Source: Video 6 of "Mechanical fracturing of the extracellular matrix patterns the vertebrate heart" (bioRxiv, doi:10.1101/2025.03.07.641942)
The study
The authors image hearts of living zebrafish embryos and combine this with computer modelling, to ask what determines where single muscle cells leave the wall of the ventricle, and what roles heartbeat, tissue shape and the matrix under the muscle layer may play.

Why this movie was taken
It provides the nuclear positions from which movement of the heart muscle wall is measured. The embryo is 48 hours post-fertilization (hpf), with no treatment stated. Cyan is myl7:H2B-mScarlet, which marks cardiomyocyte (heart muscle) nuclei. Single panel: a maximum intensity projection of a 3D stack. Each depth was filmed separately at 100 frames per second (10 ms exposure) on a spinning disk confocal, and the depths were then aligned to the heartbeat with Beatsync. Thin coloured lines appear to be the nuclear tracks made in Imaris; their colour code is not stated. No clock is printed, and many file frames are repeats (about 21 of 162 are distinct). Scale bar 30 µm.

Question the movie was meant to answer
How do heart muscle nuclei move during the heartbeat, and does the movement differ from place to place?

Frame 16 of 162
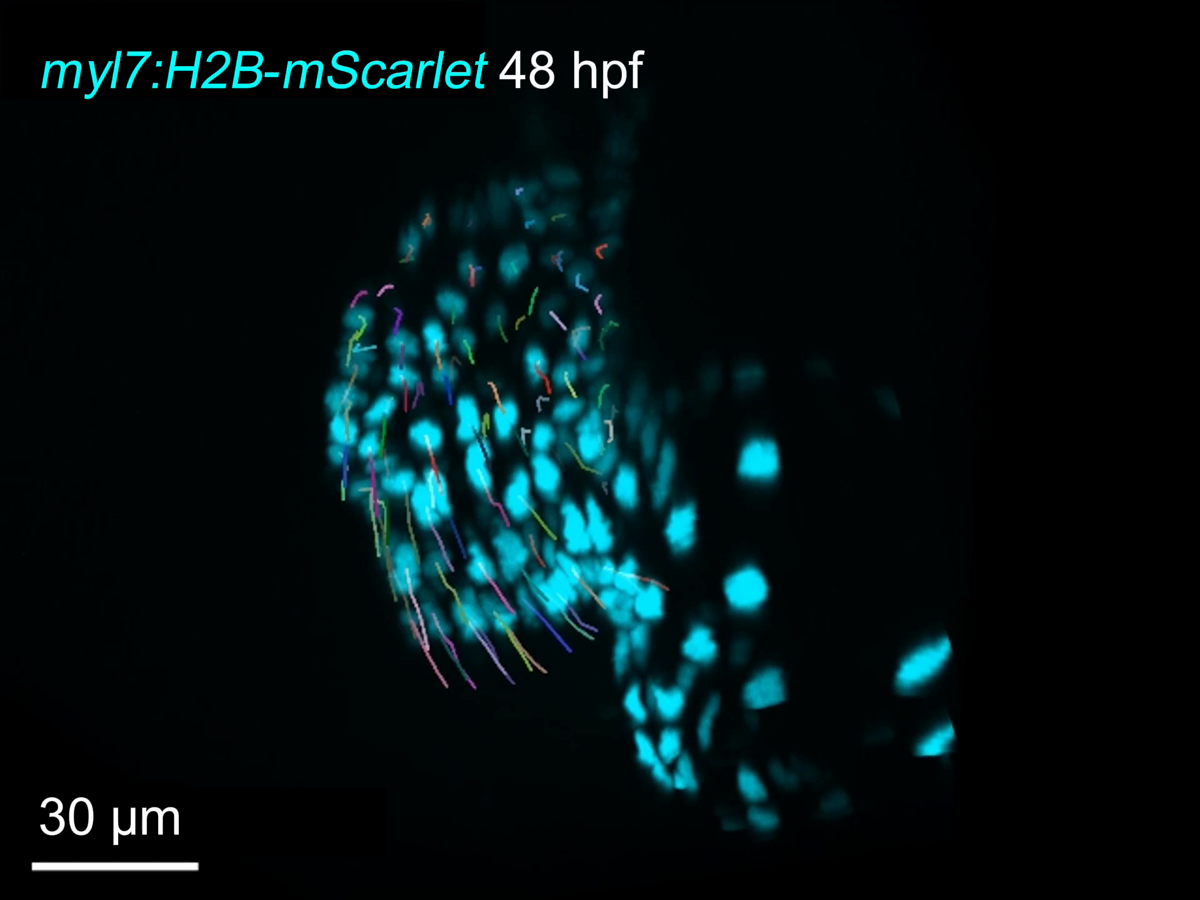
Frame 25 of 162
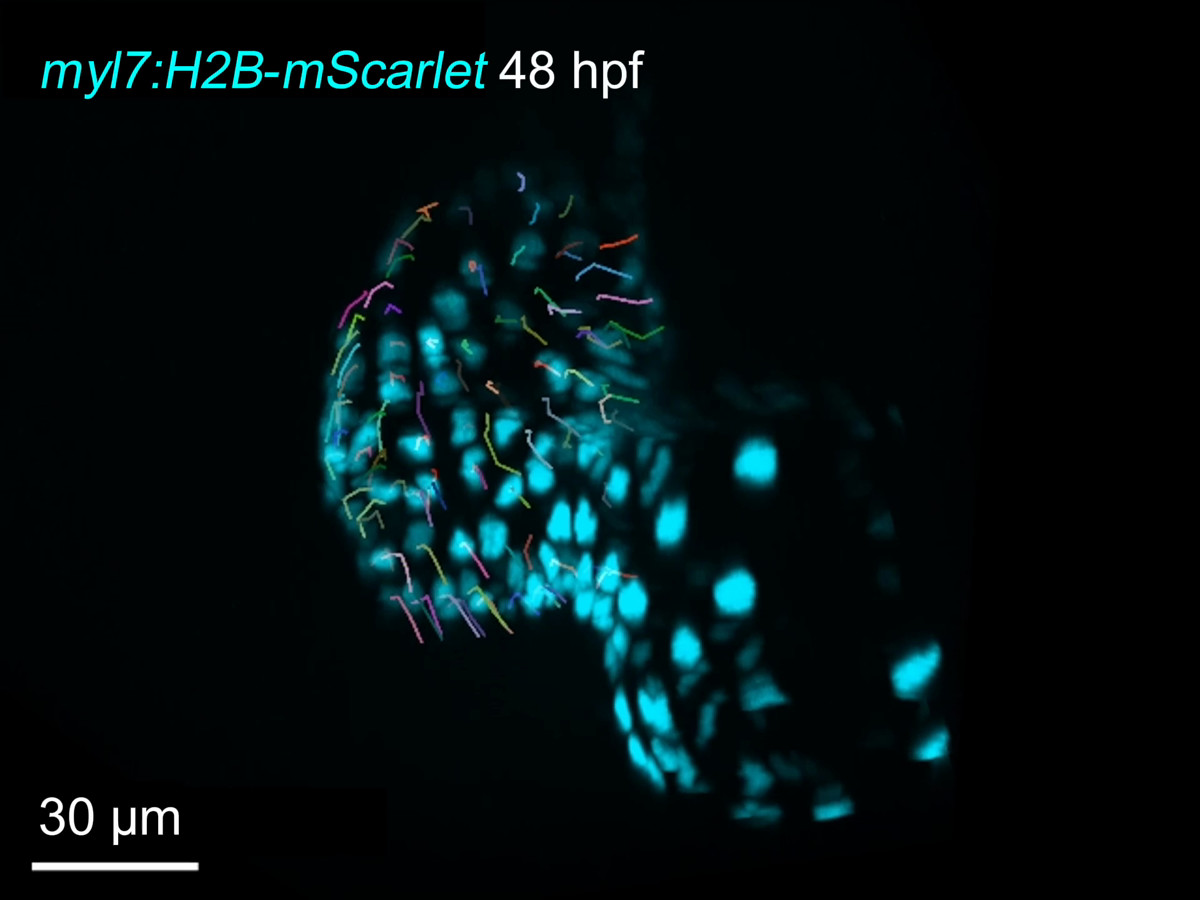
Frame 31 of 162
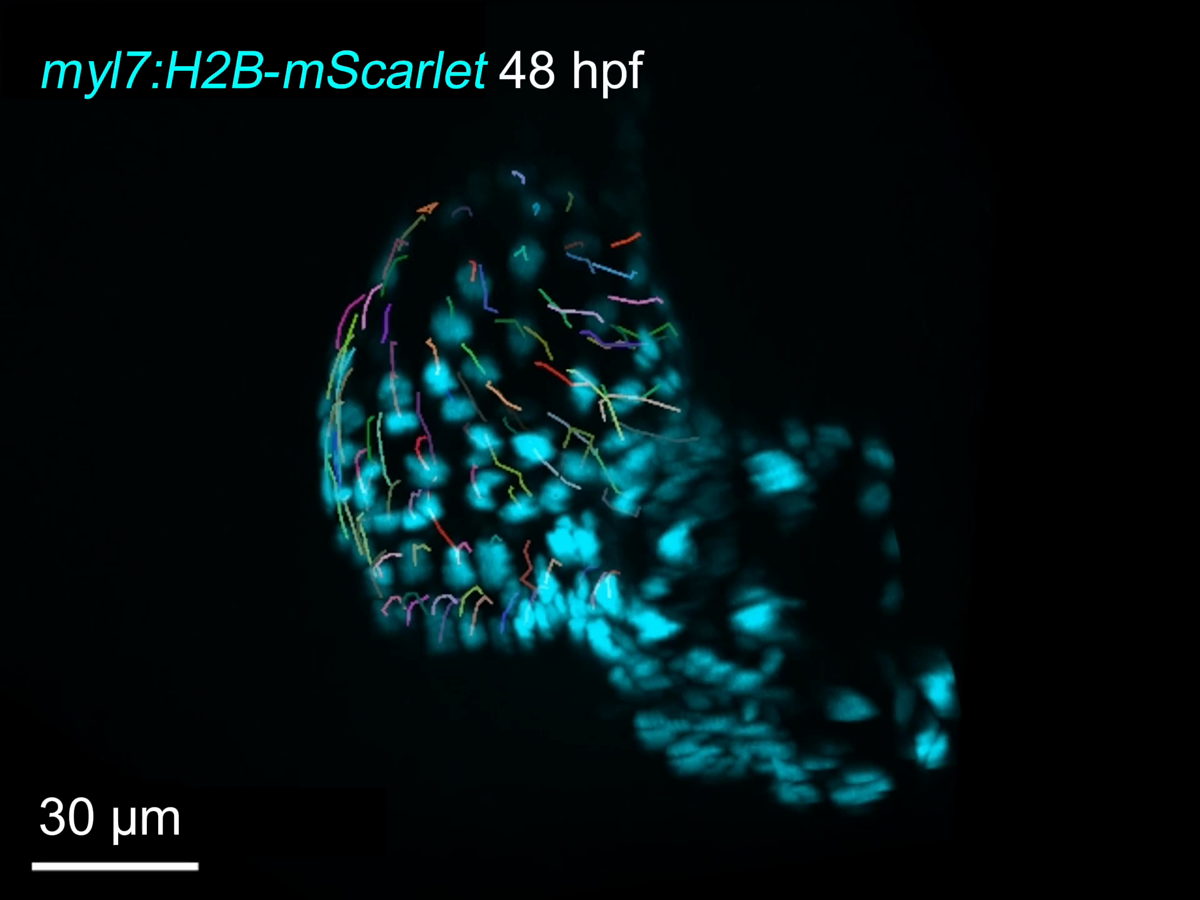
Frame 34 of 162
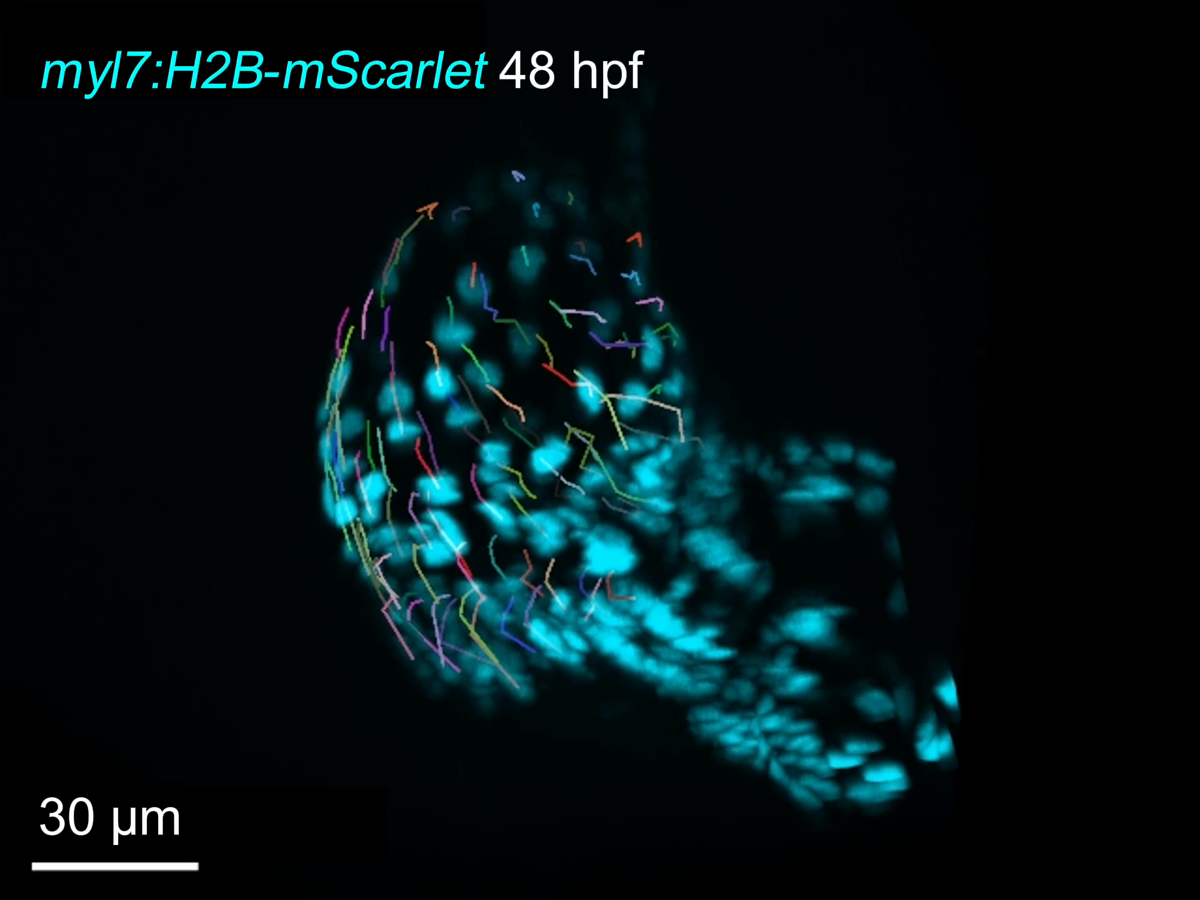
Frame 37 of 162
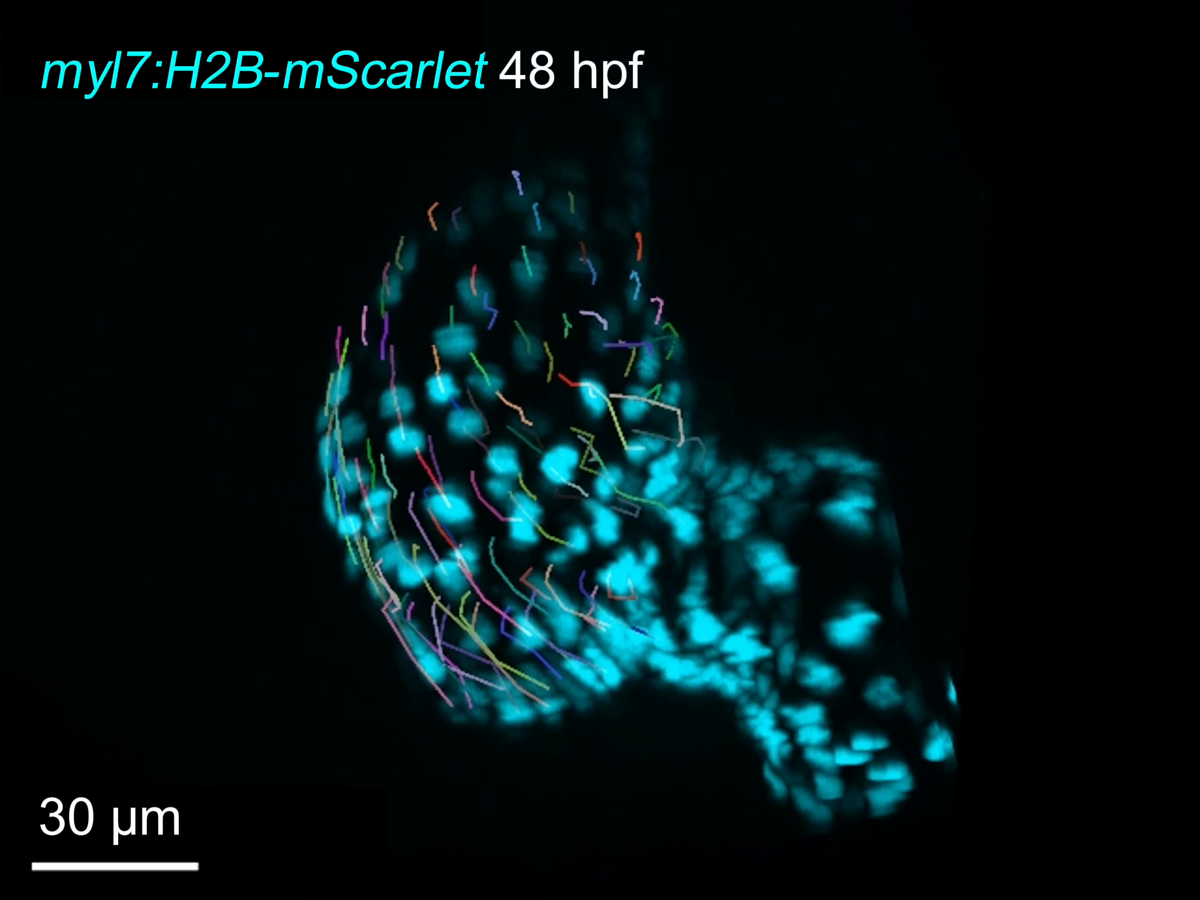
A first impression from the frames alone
Abrupt sideways swing of the outflow half while the canal-side half is still closing up. Seen: around frames 22-25 nuclei on the atrium-facing outflow wall turn sharply sideways and travel several µm toward the atrium after barely moving, while canal-side nuclei still advance. The chamber gets shorter and broader with little loss of projected area. Inference: possible causes are early regional relaxation, blood shifted inside the chamber into a compliant half, blood returning from the outflow before valves are mature, or rotation. If blood is moved within the chamber, this wall is loaded by stretch during late systole, which a single whole-chamber pressure would not predict.

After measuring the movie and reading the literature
Heart chamber's outflow half widens first
In one two-day-old zebrafish heart, the half of the pumping chamber next to the exit widens in the image about three time steps before the half next to the entrance, but the authors' strain maps of other hearts and conditions do not show this lead.

What speaks against a general finding comes first. The authors' 3D strain maps do not show the outflow half stretching first: 0 of 5 (48 hpf; 30, 36 and 42 hpf; amhc morphant). The evidence for it is one projected heart and one reconstructed beat, replayed three times.

In that heart the swing is real in the pixels. Between frames 19 and 25 at least 7 of 10 nuclei on the atrium-facing outflow wall move more than 1.9 µm toward the atrium; by frame 28 the median is 5.9 µm. The outflow half widens from 42.4 to 50.9 µm with its outer edge almost still. Patches between nuclei there gain about 35% in projected area, while canal-side patches stay at their minimum and open at frames 31-37. The outflow half leads the opening by 2.9 time points, whereas it trails the shrinking by about 1.5, the latter only just different from zero.

The first reader's other half, a canal side still closing up, is weak. The 23 canal nuclei drift 1.4 µm sideways, 0.5 µm back down, and lose 2% of area. The swing comes at the chamber's smallest size, at the turn from contraction to filling.

Its cause is open. Early regional re-expansion fits best (about 45%): stretch on both axes, little in-plane rotation, and a start before atrial nuclei speed up. The main rival is a change of shape or tilt with little true stretch (about 30%). Both 48 hpf strain movies, wild type and amhc morphant, show the upper right outline moving out and the lower right moving in while strain is near zero or low. That repeats the swing in form but not as stretch. It also makes atrial contraction an unlikely trigger. Transfer of blood within the chamber, return flow, and uneven slice alignment cannot be excluded. No blood, pressure, calcium or voltage was imaged, so loading by stretch in late systole is untested.

What does repeat is the order of shrinking: late in the cycle the outflow end stays strained longer than the canal end in the 48 hpf map (0.32 against 0.12 at file frame 34) and at 30, 36 and 42 hpf. This agrees with inflow-to-outflow activation at 36-52 hpf (PMC5747520).

The paper does not discuss relaxation order (text; Fig. 3; Supplementary Figs 7-8). The deciding test uses data the authors have: 3D area per region from the tracks, each region zeroed at its own minimum, over several hearts; then calcium imaging and gata1 morphants.

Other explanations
1. Change of shape or out-of-plane tilt with little true stretch, about 30%. For: in Video 7 the upper right edge moves out (371 to 381-383 px, file frames 46 to 4) while the lower right edge moves in (415 to 398), with strain near zero; in Video 9 (amhc MO) the upper right edge goes out 755 to 779 and the lower right in 811 to 781 over file frames 1 to 16, while strain is low. Against: area gain on both axes, fixed outer edge, poor in-plane rigid fit.
2. Blood moved from the canal half into a soft outflow half (the first reader's load idea), about 10% as leading cause. For: total outline area nearly constant at 19-22 (3089, 3126 µm2) as canal falls 1642 to 1617 and OFT rises 1447 to 1509. Against: canal area is flat or rising at 22-28 while OFT still grows; canal outline includes track tails; no lumen seen.
3. Return flow from the outflow vessel, about 5%, untestable here. For: the upper wall moves first (19-22), the wall nearer the canal at 25-28.
4. Beatsync mis-timing between depths (the OFT half is dimmer, perhaps deeper), about 10%. Against: a pure delay gives equal lags at rise and fall; measured lags have opposite signs, though the fall lag nearly reaches zero. Uneven slice warping is not excluded.
5. Atrial contraction as trigger, low: atrial nuclei speed up later, and the outline swing persists in the amhc morphant, in which the atrium is expected to contract poorly (established knowledge, not measured here).

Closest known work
Nearest opened: PMC5747520 (passages), calcium mapping of all cells at 36-52 hpf in uncoupled hearts. Same: stage, inflow-to-outflow activation, matching canal-first shrinking. Differs: no contraction; passages read give activation and rise time, not relaxation order.
PMC13312083 (passages): nuclear triads, 4-6 dpf; area ratio larger at outflow than inflow (1.97 against 1.61 at 4 dpf). Same: method and regional difference. Differs: amplitude, later stages, no timing lead in the passages read.
PMC4161048 (keyword passages): voltage and calcium at 1.5-4 dpf; hits only in the reference list.
PMC8284633 (abstract only): wall motion with blood flow by light-field plus light-sheet; not opened.
Left as new: only the order of re-expansion (outflow before canal) in one projected 48 hpf heart.

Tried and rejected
Rejected as evidence: the three repeats (one loop); the bottom outline and canal silhouette as proof of closing (track tails); OFT silhouette area at threshold 25 (clips dim nuclei and shows no clean rise: 1331, 1305, 1346, 1353 µm2 at 19-28, against 1447 to 1599 at threshold 18). Rejected as sole cause: in-plane rotation, pure timing offset, atrial trigger. Strain colours are coarse near zero; first readouts failed. Videos 4 and 5: different stage; Video 5 viewed only.

